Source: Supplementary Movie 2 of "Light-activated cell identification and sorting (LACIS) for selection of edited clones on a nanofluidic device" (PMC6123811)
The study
The authors edit CXCR4 in primary human T cells with Cas9 ribonucleoproteins, then handle single cells on a chip with a main fluidic channel and about 3500 side chambers (NanoPens, 0.5 nL each). Where patterned light hits the chip's photosensitive transistors under voltage, a local non-uniform electric field repels particles; square light "cages" are drawn around chosen cells (nominal cage speed 8 µm/s).

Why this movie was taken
It documents the loading step for control cells, which were electroporated with Cas9 carrying a scrambled guide RNA that targets no human sequence. They were imported second, into one field of view reserved for controls. Flow is stopped during loading. Single panel, brightfield, no fluorescent marker; images every 3 s. No clock or scale bar is visible in the frames supplied. Cells were loaded 1 or 4 days after electroporation; which applies here is not stated.

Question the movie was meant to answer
How do individual control cells behave in the channel and NanoPens while the light patterns are applied, and where is each at the end?

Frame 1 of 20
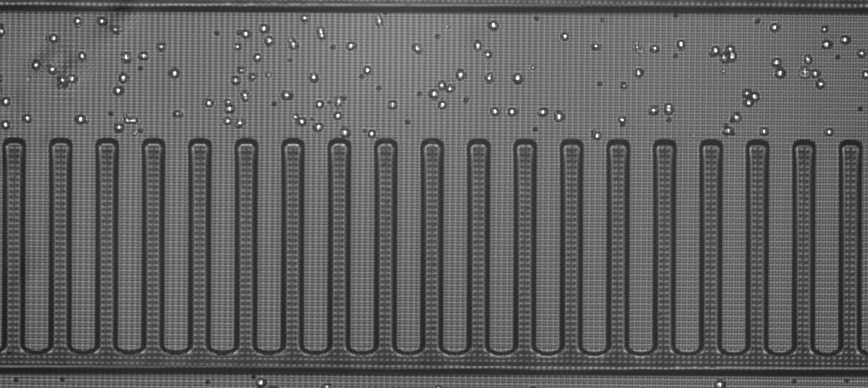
Primary human T cells that received Cas9 with a non-targeting guide are lying loose in the main channel, and every NanoPen in view that opens onto it still looks empty, so this is the population before selection. With flow stopped, the cells have presumably settled onto the photosensitive floor. T cells crawl at roughly 10 µm/min on adhesive surfaces, and in suspension primary human T lymphocytes can swim by running cortical actin rearward (PMC12148041). Such amoeboid movement is far too slow to fill pens within seconds, so the pens should stay empty unless something pushes cells in. That push comes from light: an illuminated patch of floor makes the field non-uniform, and a cell polarises differently from its medium because its intact membrane insulates a conductive cytoplasm. A light cage can therefore repel a cell from all sides and carry it along, without a label or receptor, so CXCR4 should not matter to capture.

The population is mixed. Most cells are round and refractile, as expected of unattached lymphocytes with intact membranes. A few bodies are elongated or irregular, perhaps polarised cells or touching pairs, and some cells sit in small clusters that could complicate single-cell capture. Small, dark, non-refractile bodies, a few of them pressed against refractile cells, are probably dead cells or fragments, plausibly from electroporation, though brightfield cannot prove viability. No light cages are visible yet. The coming frames test which cells respond to the cages, and where each ends up.

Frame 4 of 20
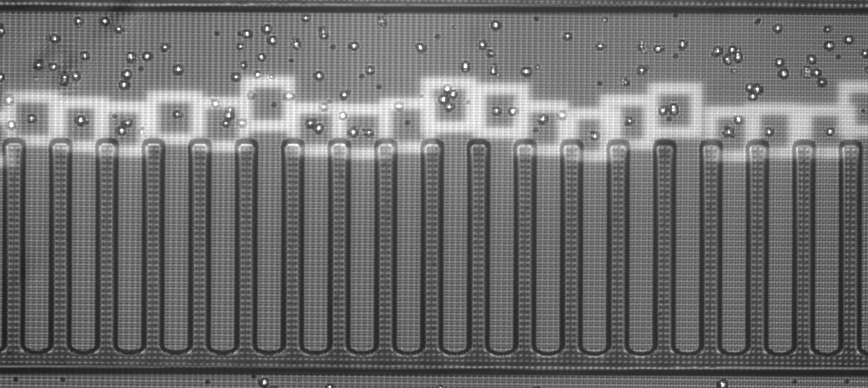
The T cells nearest the pen mouths have now been caught by light, and some have already been pushed. For the first two images after the start, the refractile cells only drift together by under a tenth of a cell diameter, probably in residual flow, while several small dark bodies do not move at all and are probably stuck to the floor. The cages then appear in one 3 s step, roughly one per pen, and within that step a loose group of four cells packs tighter inside its cage. Nearby, one cell shifts away from a cage wall toward the pens, and another moves against the drift toward its cage interior. This directed response fits repulsion by the lit walls and is too fast for crawling.

A small dark body at the inner edge of a neighbouring cage hardly moves. A leaky membrane that polarises weakly could explain this, but the body had not shared the drift either, so loose adhesion to the floor is as likely. Capture is not strictly single-cell: some cages hold pairs or groups, and a few cells lie on the walls. No cell has yet entered a pen.

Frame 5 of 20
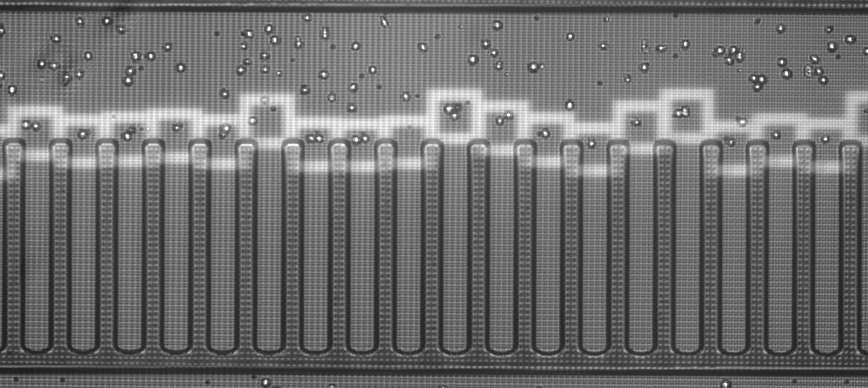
The caged T cells are now being carried toward the pens by their cages. The cages advance about a cage-wall width, and the leading walls of many have entered the pens. Most enclosed cells move about one to one and a half diameters with them, while most uncaged cells drift only about a quarter of a diameter along the channel. The exception is a trio just outside one cage, which recoils from the lit wall by about a diameter, so the outer face of a wall repels cells too. Many carried cells sit toward the trailing wall, as expected if its repulsion pushes each cell against viscous drag from the medium. The group of four is still together and packed more tightly.

Cells caught on the walls appear to be sorted by which side they lie on: one slides sideways into a cage, while another seems to be expelled into the channel and left behind.

In that same cage, the small dark body shifts only about half a diameter, so the refractile cell catches up with it and the two now sit side by side ahead of the trailing wall. The body is therefore not firmly stuck, but it is moved less than the cell. A leaky membrane, small size or loose adhesion to the floor could each cause that. Some cells have reached the pen mouths, but none is clearly inside.

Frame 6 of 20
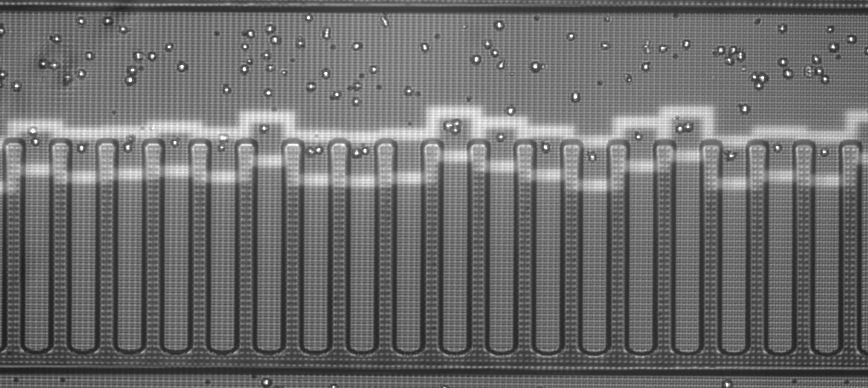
The first control T cells have crossed the mouths of their NanoPens, pushed in by the repulsive field at the trailing cage walls. They advance about one to two cell diameters, and most keep pace with the cages, as expected if electrical repulsion balances viscous drag. At least two pairs enter without separating, and the group of four, still outside, travels as a tight cluster, so these pens will probably not hold single cells.

Capture is also becoming more selective. In the cage beside the four, two cells become one: one advances, while its partner near the trailing wall moves back into the channel as the wall passes. Another wall-side cell farther along is expelled similarly. Both are refractile, so escape here probably reflects position in the field more than viability.

Small dark bodies slip behind the walls, one of them leaving an apparently empty cage. This fits weaker forces on small or leaky particles, without distinguishing the two.

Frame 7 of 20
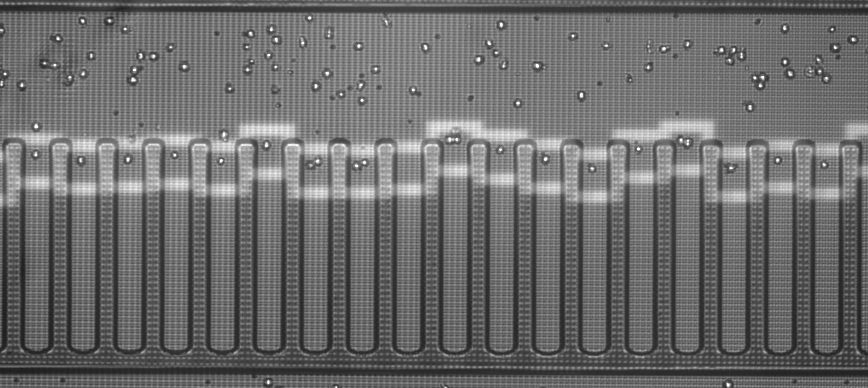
Most caged T cells are now just inside their NanoPens, and the trailing walls are shedding the bodies that lay on them. Enclosed cells advance by about the same step as the cages, a little over one cell diameter, so repulsion and drag still seem balanced. A cell that had sat close to its trailing wall moves farther than its cage, as expected if repulsion is steepest near the lit edge.

Two refractile bodies on walls separate from the cells ahead of them: those cells continue into the pens, while the wall bodies shift back toward the channel. A third body, refractile when first caged but dim now that it lies on a wall, also falls behind, leaving one clear cell in that pen. Loss at the wall thus makes some captures single. An uncaged cell just behind another wall moves away faster than the general drift, again showing repulsion from the outer face.

Two pairs go deeper side by side, so companions pushed equally stay together. The group of four is no longer evenly placed: two cells lie ahead of the trailing wall at the pen mouth, while its rear is already on the wall and looks dim there, so the wall may divide it.

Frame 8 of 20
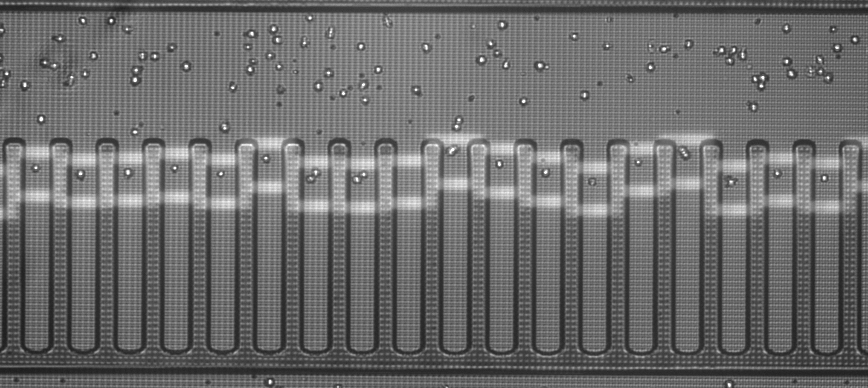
The trailing wall at one pen mouth has split the group of four T cells: about two lie just inside the mouth ahead of the wall, touching, and two refractile cells now sit behind the wall in the channel. The cluster was pressed against the wall, so its rear cells probably crossed the field maximum and were then repelled outward. Separation also suggests that any adhesion between front and rear cells was weak.

Elsewhere, enclosed cells move deeper in step with their cages, by a little over one diameter. Two pairs remain together, and another compact group tilts as it enters. An irregular group that includes dark material also keeps pace, so darkness alone does not predict weak repulsion.

Three bodies shed at other walls move farther into the channel, by most of a diameter. One that looked dim on its wall now appears to be refractile, so its earlier darkness was probably partly a lighting or focus effect, weakening the dead-cell reading for that body.

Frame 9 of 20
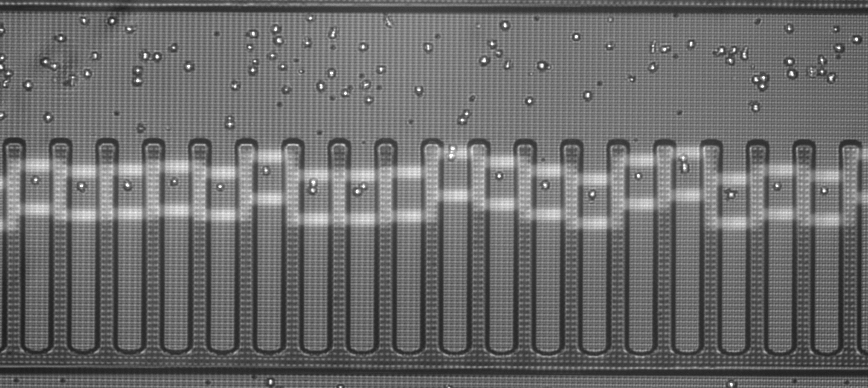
Most T cells enclosed by cages now move down their NanoPens at the cages' pace, about one to one and a half cell diameters. Single cells keep nearly the same distance from the trailing wall, so repulsion and drag remain balanced. The exception is the remnant of the group of four: its two cells barely advance while the wall overtakes them, and they now lie on it, so their fate is open. Their two former companions keep moving into the channel, still touching.

That remnant, another pair and a group near its trailing wall have turned toward the pen's long axis, though another pair stays oblique. Induced dipoles may be aligning touching cells near the wall, or the rear cell may simply lag.

One caged cell, refractile on entry but dim in the previous image, is refractile again and has kept pace throughout, so brief darkness reflects focus or tumbling rather than death. In a neighbouring pen, a small dark body that had been carried about three diameters from the channel beside a refractile cell is now left behind the trailing wall, just inside the mouth. It was evidently pushed, but less strongly than the cell. In the channel, some refractile cells near the pens drift while a small dark body stays put, perhaps stuck to the floor.

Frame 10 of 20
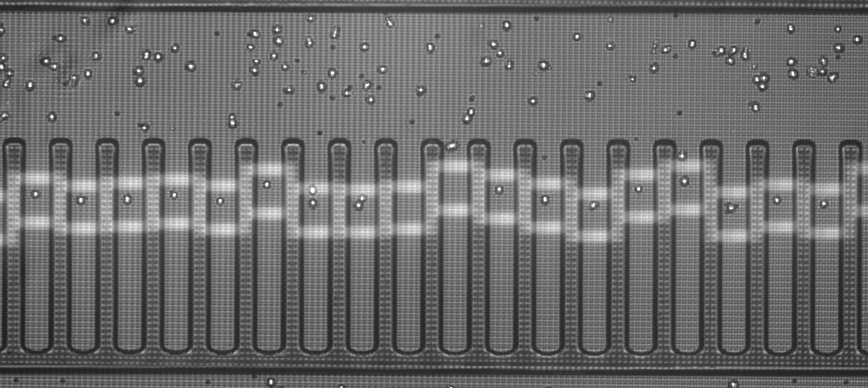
The trailing walls are now breaking up the remaining groups of T cells. The two-cell remnant of the group of four has been passed by its wall and lies at the pen mouth, still touching but turned across the pen, so that cage now looks empty. The group near another trailing wall has split: one refractile cell continues inward while its partner is left behind the wall, nearer the channel. In a third pen, the rear cell of a pair lags and reaches the wall as a gap opens to the leading cell.

All three had lined up along the pen beforehand, so that alignment was probably the rear cell lagging rather than lasting dipole attraction. Neighbouring cells therefore get opposite fates from small differences in position.

Most single cells still advance with their cages, by about one and a half diameters. The oblique pair and the irregular group also keep pace. The two cells shed earlier from the group of four now merely drift with the channel cells, as expected because field repulsion falls off steeply with distance.

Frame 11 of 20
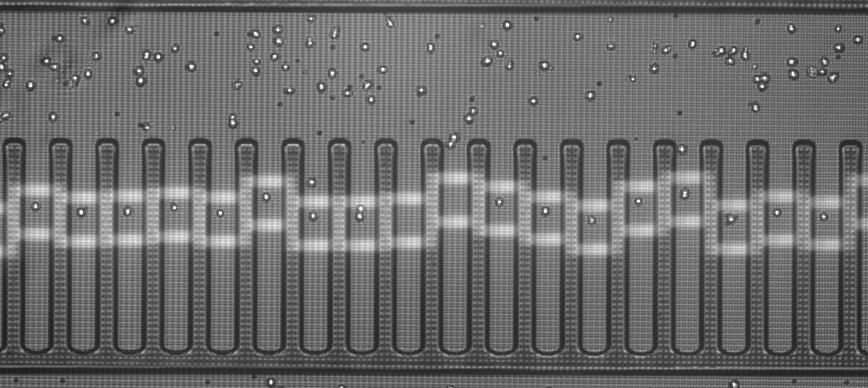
The trailing wall has now split the pair whose rear T cell had reached it. The leading cell moves deeper in step with its cage, while its partner is left behind and moves almost a cell diameter toward the channel. Opposite motion on the two faces of one wall fits the rear cell having crossed the field maximum. The cage now holds one cell, but the expelled one is still inside the pen, so single capture is not yet single occupancy.

The cell split off earlier in another pen has been pushed back close to the mouth, and the remnant of four moves out through its pen mouth still touching, so my early reading of weak adhesion may not apply to these two.

The oblique pair has turned along its pen, its rear cell close to the wall. Earlier lined-up pairs split, so this one may be next.

Single cells and the irregular group keep pace, advancing just over one diameter.

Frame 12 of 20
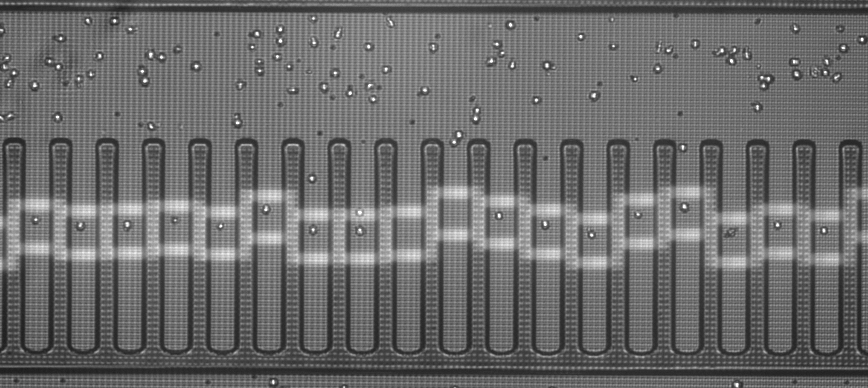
The last clear pair of control T cells is now being pulled apart, as the previous note anticipated. The leading cell goes deeper than its cage by a small margin, while its partner advances only about half a diameter and is overtaken by the trailing wall, on which it now lies. Their centres go from less than one diameter apart to about two within 3 s, so any adhesion was weaker than the field's pull. Whether the rear cell is expelled is not yet settled.

The cell expelled from the neighbouring cage has slowed to under half a diameter toward the channel as the wall recedes, as expected of a short-range force. It remains inside the pen, where it could still end up as a second occupant. The remnant of the group of four just drifts along the channel. The cell shed at another pen mouth hardly moves and sits just inside the mouth, probably sheltered there from residual flow, so that pen too may gain a second occupant.

Single cells and the irregular group keep pace, about one to one and a half diameters deeper.

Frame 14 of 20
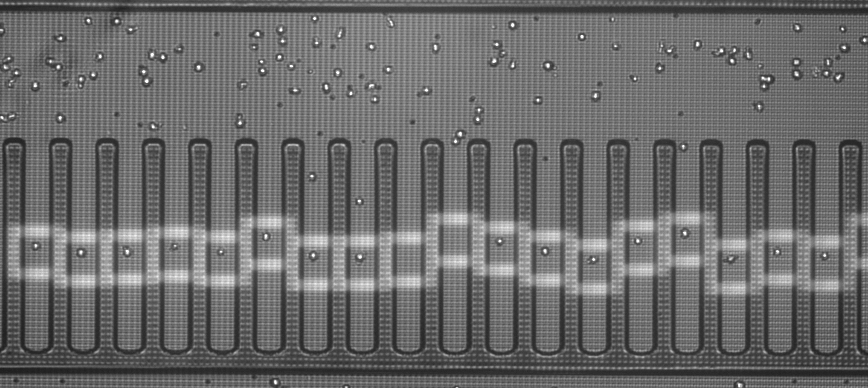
The last contested T cell has been expelled: the rear member of the split pair crosses the trailing wall and moves back toward the channel, by almost a diameter in the first 3 s and under half in the next. That burst and slowdown repeats its neighbour's path, as expected of a cell pushed off the wall's outer face into a weakening field while drag stops it. Its former partner keeps pace with the cage.

The neighbour's expelled cell has now almost stopped, about a third of the way from the mouth to its cage. Both pens therefore hold a carried cell plus a stray. With flow stopped and no wall pushing them, the strays will probably stay, so each pen may end with two cells despite single-cell capture.

All other carried cells descend steadily, by nearly one and a half diameters per image. One, previously round and refractile, now looks darker and irregular; tumbling, focus, a dark body attached to it or a true shape change could explain this. Two cages appear to be travelling empty.

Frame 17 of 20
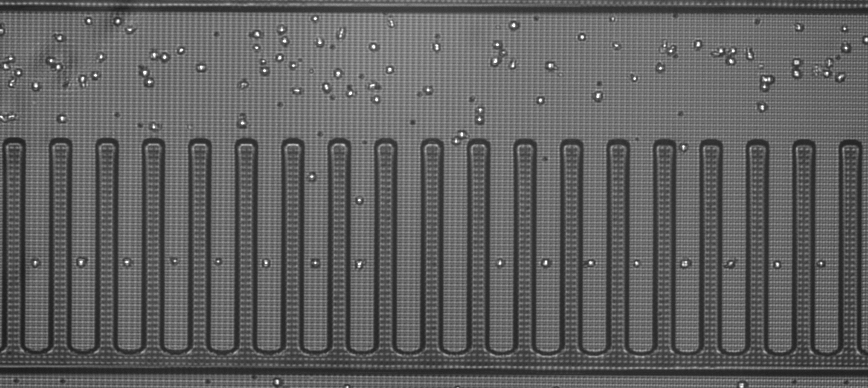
The control T cells have been delivered and released about halfway down their NanoPens. Cells already deepest needed only a short last step and lost their cages within 3 s. Shallower ones kept moving at nearly one and a half diameters per image and were freed later. All stop at nearly the same depth, within about a quarter of a diameter, as expected if every cage ends at a set position with its cell balanced at a similar distance from the trailing wall.

Once uncaged, each cell stops advancing at once, since drag leaves no inertia. Released cells beside a pen whose cage is still lit shift sideways away from it, by up to a quarter or so of a diameter, so the field probably reaches past the pen wall. No such shift is seen once the last cages go out. This shows no active escape, though a few seconds is too short to judge crawling. In the channel the drift briefly reverses as most cages vanish, so the cells there are being carried passively by residual flow.

Of 18 complete pens, 16 hold delivered material and two contain no cell, confirming the empty cages. Both expelled strays stay in place, and a third shed cell sits just inside another mouth, so three pens contain an extra refractile cell. One delivered cell turned from round to forked as its cage was removed, and another body has two bright lobes, so brightfield cannot confirm that every other pen holds one cell.

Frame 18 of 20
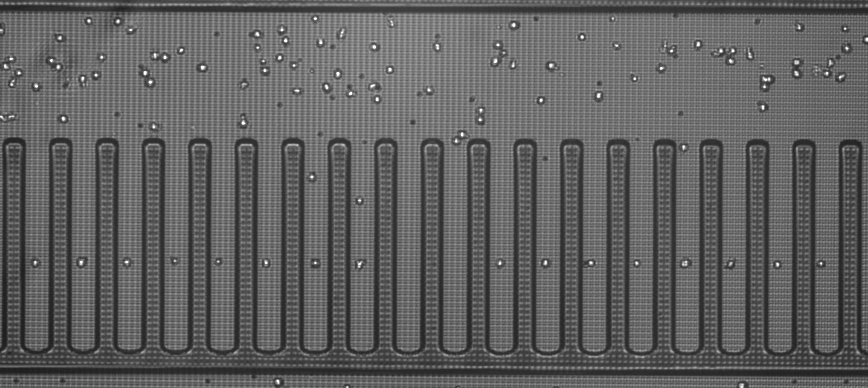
The delivered T cells simply stay where they were released. Neither they nor the strays move measurably in this interval, so all 16 occupied NanoPens keep their contents and the two empty pens stay empty. Even a T cell crawling at 10 µm/min would cover only about half a micrometre between images, so this stillness does not show that the cells are immobile or unhealthy.

The channel offers a useful contrast: many refractile cells there still creep along it, mostly by less than a tenth of a diameter, probably in residual flow. The dead-ended pens probably shelter their cells from that flow, which would explain why no cage is needed to hold them. Not every channel body drifts: a few small dark ones and some refractile cells stay put, probably stuck to the floor. One faint speck near the pen mouths moves farther than its neighbours, perhaps because it floats higher, where flow is faster.

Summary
T cells crawl, and can even swim in suspension (PMC12148041), but far too slowly to fill NanoPens in seconds, so the loading here is electrical. Lit walls make the field non-uniform, and cells polarise and are repelled. No label or receptor is needed, so CXCR4 should not matter. Times count the first frame as 0 s.

Until about 6 s, loose control cells only drifted in the channel, while many small dark bodies stayed fixed. Cages appeared by 9 s, and carried cells crossed the pen mouths at about 15 s, keeping pace with the cages as repulsion balanced drag. From 15 to 39 s, trailing walls split groups: inner cells continued, while cells that crossed the wall were pushed outward. A group of four was split at 21 s, and none of its cells was delivered. Two other expelled cells stopped inside their pens, and a third just inside a mouth. By 48 s, delivered cells lay uncaged about halfway down; some had been nudged sideways by cages still lit in neighbouring pens. From then to the last frame at 57 s they remained there, while channel cells still drifted slightly, consistent with pens sheltering their contents from flow.

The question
Largely answered. Frames 4–14 show cells being caught, carried or shed according to their position relative to the walls. Frames 17–20 show the outcome: of 18 complete pens, 16 hold delivered material at nearly one depth and two contain no cell. Two occupied pens also contain an expelled cell nearer the mouth, and a third has one just inside its mouth. A small dark body lies just inside another occupied pen, and the remaining cells stay in the channel.

Single-cell occupancy is not certain everywhere, because some delivered bodies look irregular and one has two bright lobes. Brightfield at this scale cannot establish viability or editing state, and 3 s sampling misses the wall crossings.

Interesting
First, contacts between cells differ in strength. Several touching cells separated, but the group of four divided two and two, and each expelled pair stayed in contact to the last frame (frames 8–20). They could be adhering through LFA-1, incompletely divided, or simply never pulled apart. Confidence is low. Blocking LFA-1 and staining DNA and membrane before repeating the pull would help.

Second, several small dark bodies lagged or slipped through walls, whereas most refractile cells were carried (frames 4–9). Leaky membranes, small size or sticking to the floor could explain this. One was carried about three diameters into a pen before lagging, dark bodies touching refractile cells were delivered with them, and some dimness lasted only one to three images. The lag is fairly clear, its cause is not. Tracking size-matched cells with a dead-cell dye would help separate the explanations.

Third, one delivered cell looked round while carried (frame 14) but forked from frame 15, when its cage was removed, to the end. Tumbling, focus, a hidden doublet, or a shape response to field or light could explain it. Confidence is low. Higher-magnification imaging with membrane and calcium dyes, comparing caged and uncaged cells over hours, would test this.

